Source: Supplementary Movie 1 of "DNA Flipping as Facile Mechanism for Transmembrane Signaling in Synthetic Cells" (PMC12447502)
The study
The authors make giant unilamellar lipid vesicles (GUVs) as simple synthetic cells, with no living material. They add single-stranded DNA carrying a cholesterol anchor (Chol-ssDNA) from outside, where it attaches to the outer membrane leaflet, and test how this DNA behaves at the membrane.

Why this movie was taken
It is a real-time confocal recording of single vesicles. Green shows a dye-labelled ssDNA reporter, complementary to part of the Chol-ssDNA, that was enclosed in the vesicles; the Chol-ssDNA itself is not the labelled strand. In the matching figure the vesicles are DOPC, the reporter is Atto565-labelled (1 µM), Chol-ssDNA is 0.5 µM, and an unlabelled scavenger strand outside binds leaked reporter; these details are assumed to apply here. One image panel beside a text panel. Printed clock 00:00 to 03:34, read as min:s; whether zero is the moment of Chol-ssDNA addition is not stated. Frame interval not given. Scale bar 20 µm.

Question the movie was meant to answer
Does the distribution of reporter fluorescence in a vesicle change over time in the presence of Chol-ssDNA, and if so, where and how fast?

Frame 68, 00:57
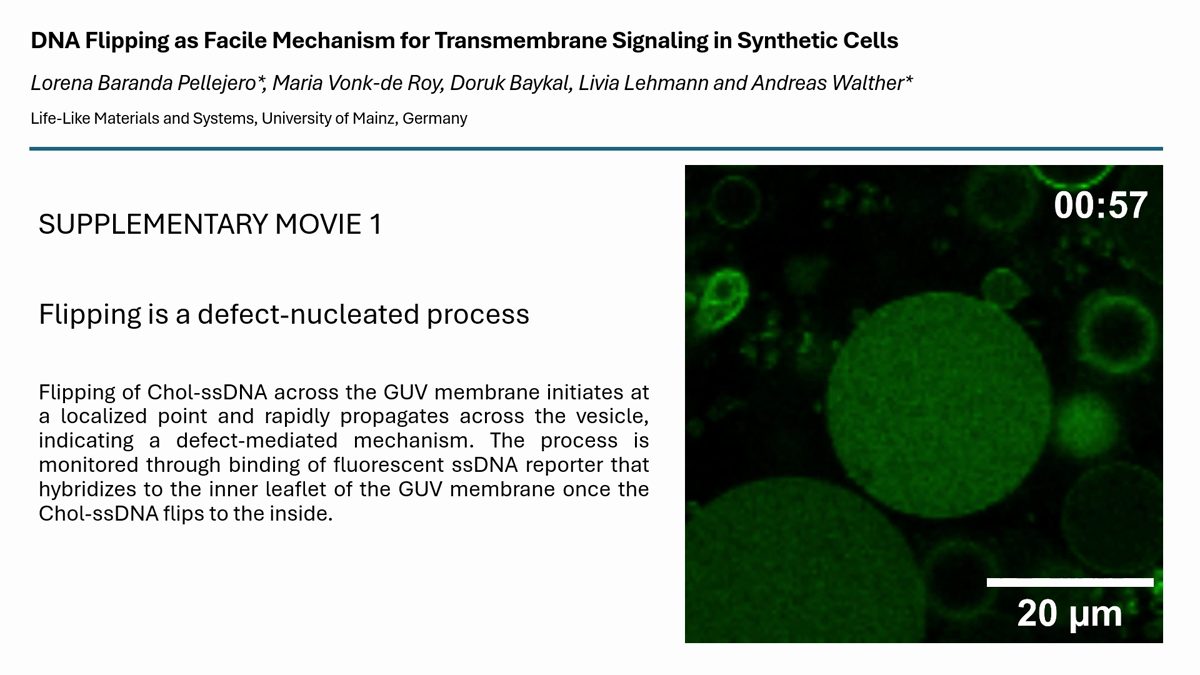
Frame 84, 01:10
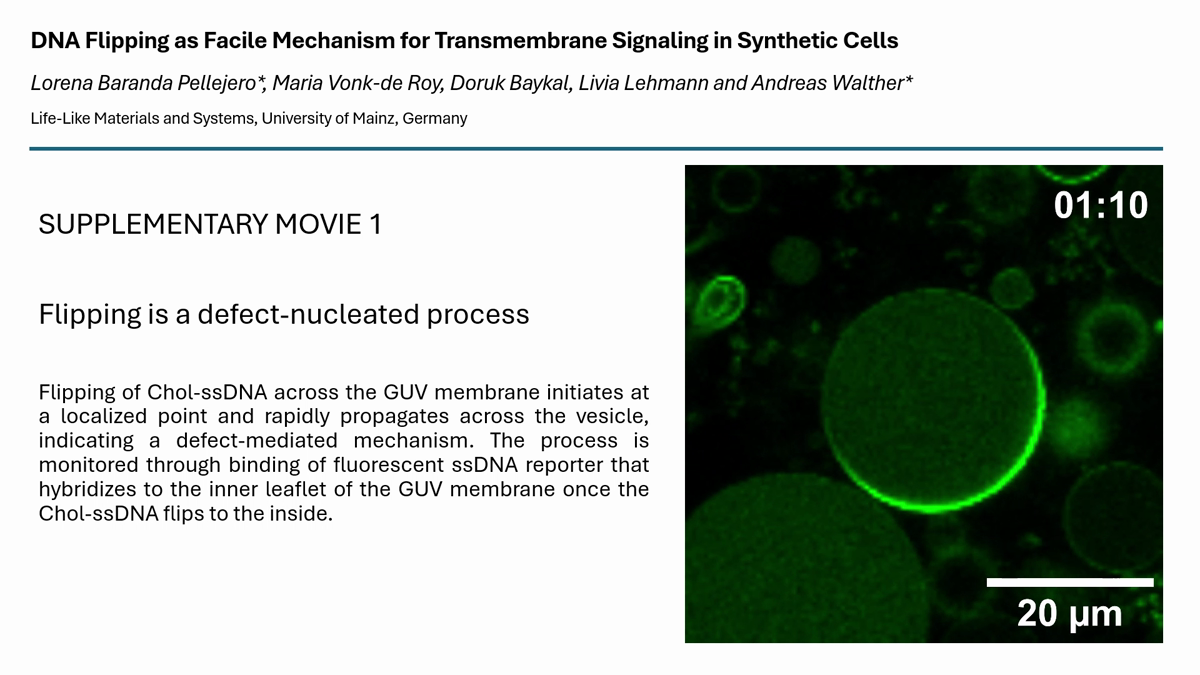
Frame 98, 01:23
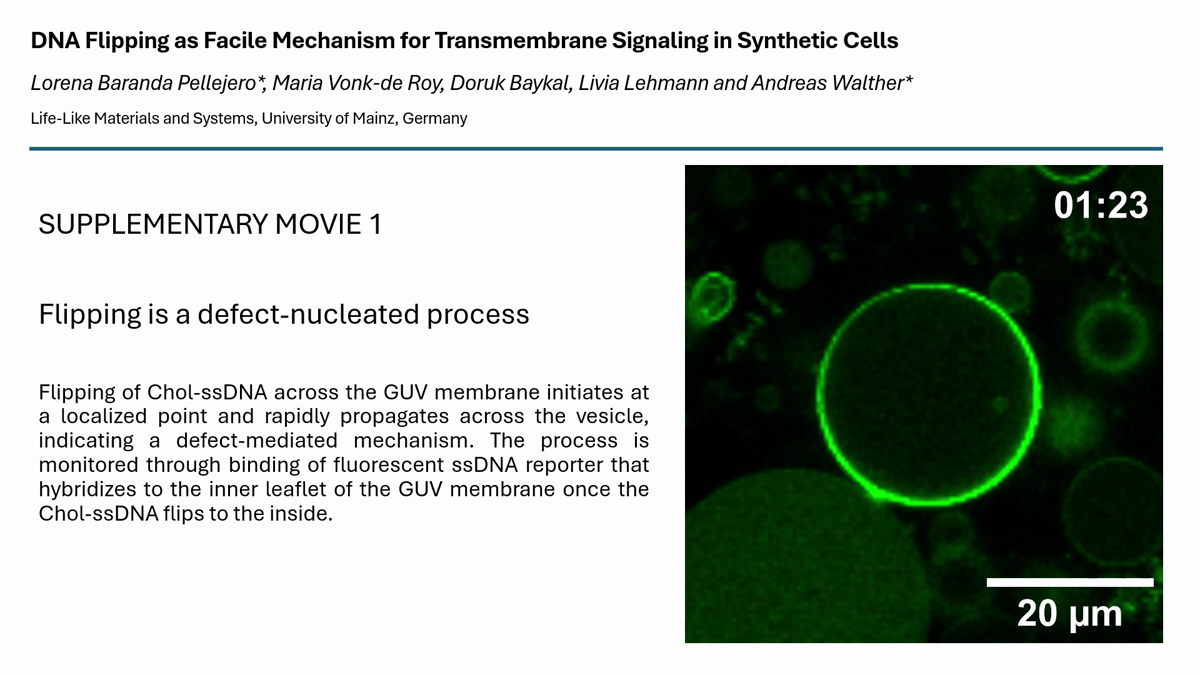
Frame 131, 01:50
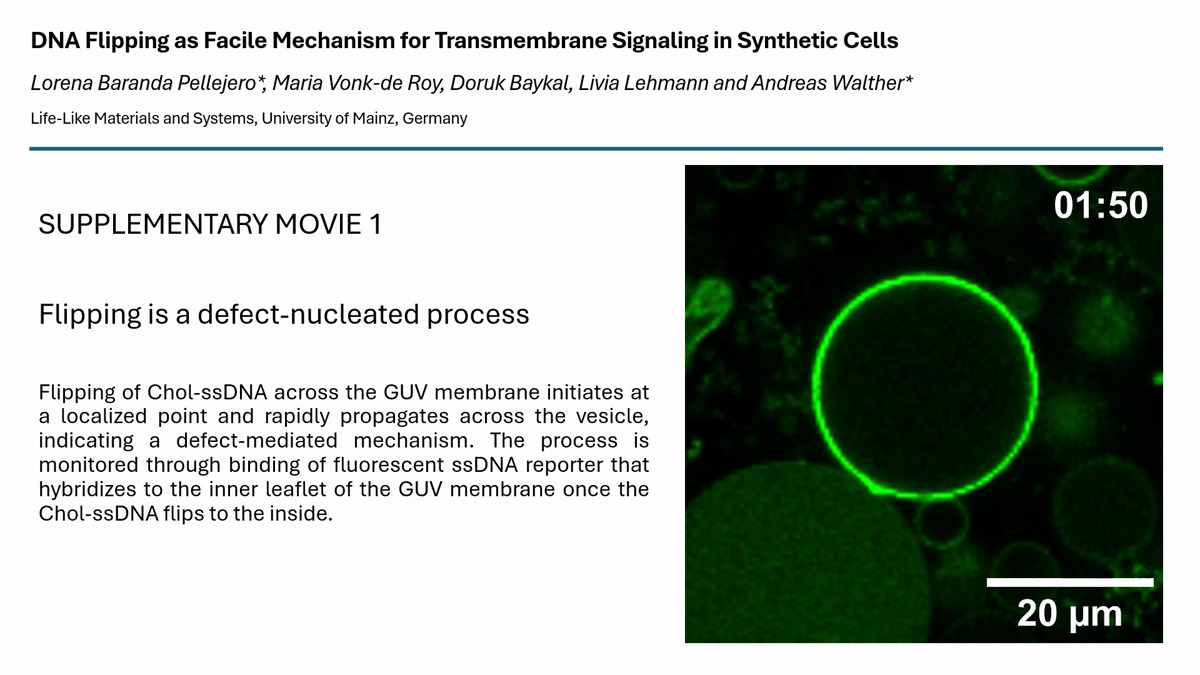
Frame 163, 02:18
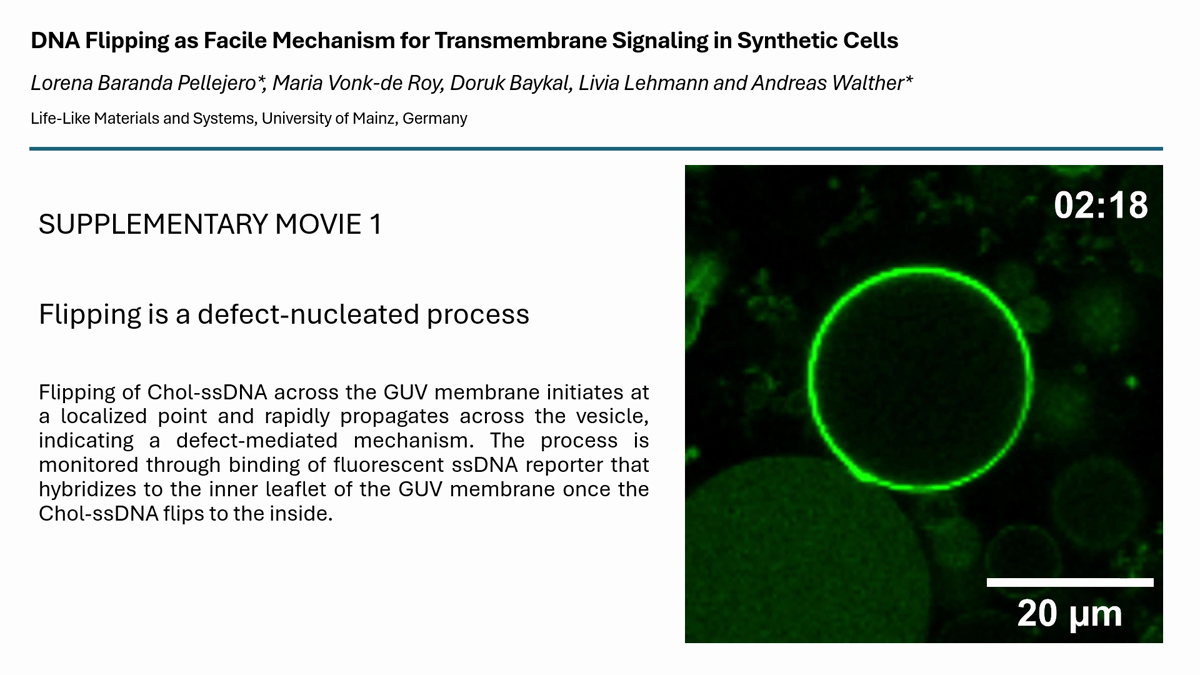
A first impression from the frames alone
Reporter is captured faster than a nanometre-scale hole fed by sparse Chol-ssDNA could easily supply. Seen: the lumen falls to about 60% by 01:10 and about a quarter by 01:23, while a one-sided arc grows into a ring. Known: free short DNA mixes across this lumen in about a second, so the loss rate should follow how fast binding partners become available inside. Inference: at the assumed 1 µM, the lumen holds about 5.5-6 million strands, so about 2 million are captured in the first 8 s or so, or 200,000-300,000 per second. If the outer leaflet held only a few thousand strands per µm² (the density needed to match the reporter), 2D diffusion at about 8 µm²/s to a nanometre-scale hole would deliver only tens of thousands per second. Either the outer coat is much denser, the entry zone is close to micrometre-sized, Chol-ssDNA also arrives from solution, flipping spreads across the membrane, or leakage accounts for part of the lumen loss. The lumen curve could therefore act as a flux meter that separates a single fixed hole from propagating flipping.

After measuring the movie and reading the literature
DNA entry may outpace one sparsely fed pore
In one synthetic cell, reporter DNA moved from the interior to the membrane at an estimated 300,000 strands per second, which is hard to supply through one tiny pore unless the DNA coat outside is very dense, a density nobody measured.

What could not be tested comes first: nobody measured the density of DNA on the outside of this vesicle, its true reporter concentration, or its pores. Everything about mechanism is inference from 1 vesicle.

What is seen is firm. The vesicle empties onto its membrane, starting on the lower-right flank. Its lumen falls to 60% by 01:10 and 29% by 01:23, time constant 8.6 s, while a neighbour stays steady. If the reporter is at 1 uM, that is about 290,000 strands per second, peaking near 360,000. It is a fast case: two of the three events in SI Figure S7 are slower, and I have no valid rate from other movies.

Leakage is unlikely to be the main cause. The rim clips the display, but rebuilt from its edges it holds about 88% of the lost signal.

The reader's supply sum holds under its own premise. With the minimum density that matches the reporter and an assumed diffusion of 8 square micrometres per second, one 5 nm pore receives about 17,000 strands per second. But the added DNA could in principle coat vesicles up to about 65,000 per square micrometre, which would just suffice. One pore under a dense coat is strained, not excluded. A micrometre-sized hole is unlikely, because vesicles in the paper keep small dyes, though not tested in this one. Many small pores over a zone ask for a milder coat, and I prefer that reading at about 45%.

The lumen curve alone does not separate these cases. The ring's shape constrains transport more than pore number: a local source fits best at 10-12 square micrometres per second for clip levels 80-230, and a growing source fits modestly better. Against this, a published lipid value is about 1, the paper's FRAP gives 0.33, uncapped data give 18 with a poor fit, and the starting flank dims after 35 s without explanation.

The source paper plots what looks like this event (Figure 3) and counts strands in Note 1, but I found no rate or supply budget. Its statement that FRAP diffusion outruns the ring does not fit this vesicle: at 0.33, mixing would take about 280 s, yet the ring is even by about 33 s. A 2 s bleach and inconsistent spot sizes may have lowered the FRAP value; that is a suspicion.

The nearest other result is the DNA toroidal pore that flips lipids. Measuring outer density and co-loading a dye in fast events would decide.

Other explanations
1. One nanopore with a very dense coat (about 30%). For: allowed by the loose supply ceiling at D 8-14 (needs 33,000-64,000/um2). Against: one strand per 16-30 nm2 is close to crowding, and threading time of a charged 26-mer is ignored.
2. Flipping spreads across the membrane (about 20%, overlaps the preferred reading if new pores keep opening). For: letting the source grow improves the fit (13.1 against 17.2, with two more or fewer free terms), and a front with D free gives the lowest rim rms in the joint fits (12.9). Against: with D held at 0.33 the front fits worse (28.5), and freeing D returns 8.2.
3. One micrometre-sized hole (under 5%). Against: Alexa 647 and FITC retained in the paper; a 0.5 um hole would lose about 44% of a small dye here in 20 s (dye D assumed 300). Caveat: dye was not present in this vesicle, and the plotted Alexa event was slower (200 s).
4. Leakage explains the loss (under 10%). Against: about 88% recovered on the rim; clipping, dye brightness on binding and section geometry leave room for a modest leak.
5. Arrival from solution through the hole (under 3%): about 600/s for a 5 nm-radius hole (4Dac, assumed D 100).
6. Bleaching, focus, display scaling (under 5% for the lumen curve): neighbour steady. Clipping does bias rim height.

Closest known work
Nearest: PMC12447502 (source, opened): same event, curves and minimum strand count. Left as new: the rate per second, its comparison with supply to a pore, and the mismatch between ring closure and the FRAP value, all for 1 vesicle.
PMC6013447 (opened, passages): DNA toroidal pore in GUVs flips over 10^7 lipids per second. Same: leaflet-to-leaflet transfer through a DNA-linked toroidal pore. Differs: lipids, not anchored strands. Scaling to 2,720 strands/um2 gives about 31,000/s, about a tenth of the rate here.
PMC7322398 (opened, passages): GUV lipid FRAP in the range of 1 um2/s, below my fitted value; counts against it.
PMC12415194 and PMC8193631: seen in search only, not opened; transient poration by peptides, and cholesterol-DNA on vesicles.

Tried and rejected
Rim peak brightness: clipped at 255, replaced by flank fits and capped comparisons. No-cap fit gives D 18 with rms 32, so D depends on how clipping is treated. Growing patch at D 0.33 hit its speed bound at rms 31.7. Lumen regions in Movies 2 and 3 were misplaced; numbers discarded. Tracking before about frame 18 unreliable and unused. The late dimming of the starting flank (from about 35 s) runs against simple fast mixing; tilt, focus or shape are untested, and it was outside the fit window. The lumen curve alone does not separate a fixed hole from spreading flipping: different models fit within 0.8-1.6 counts.

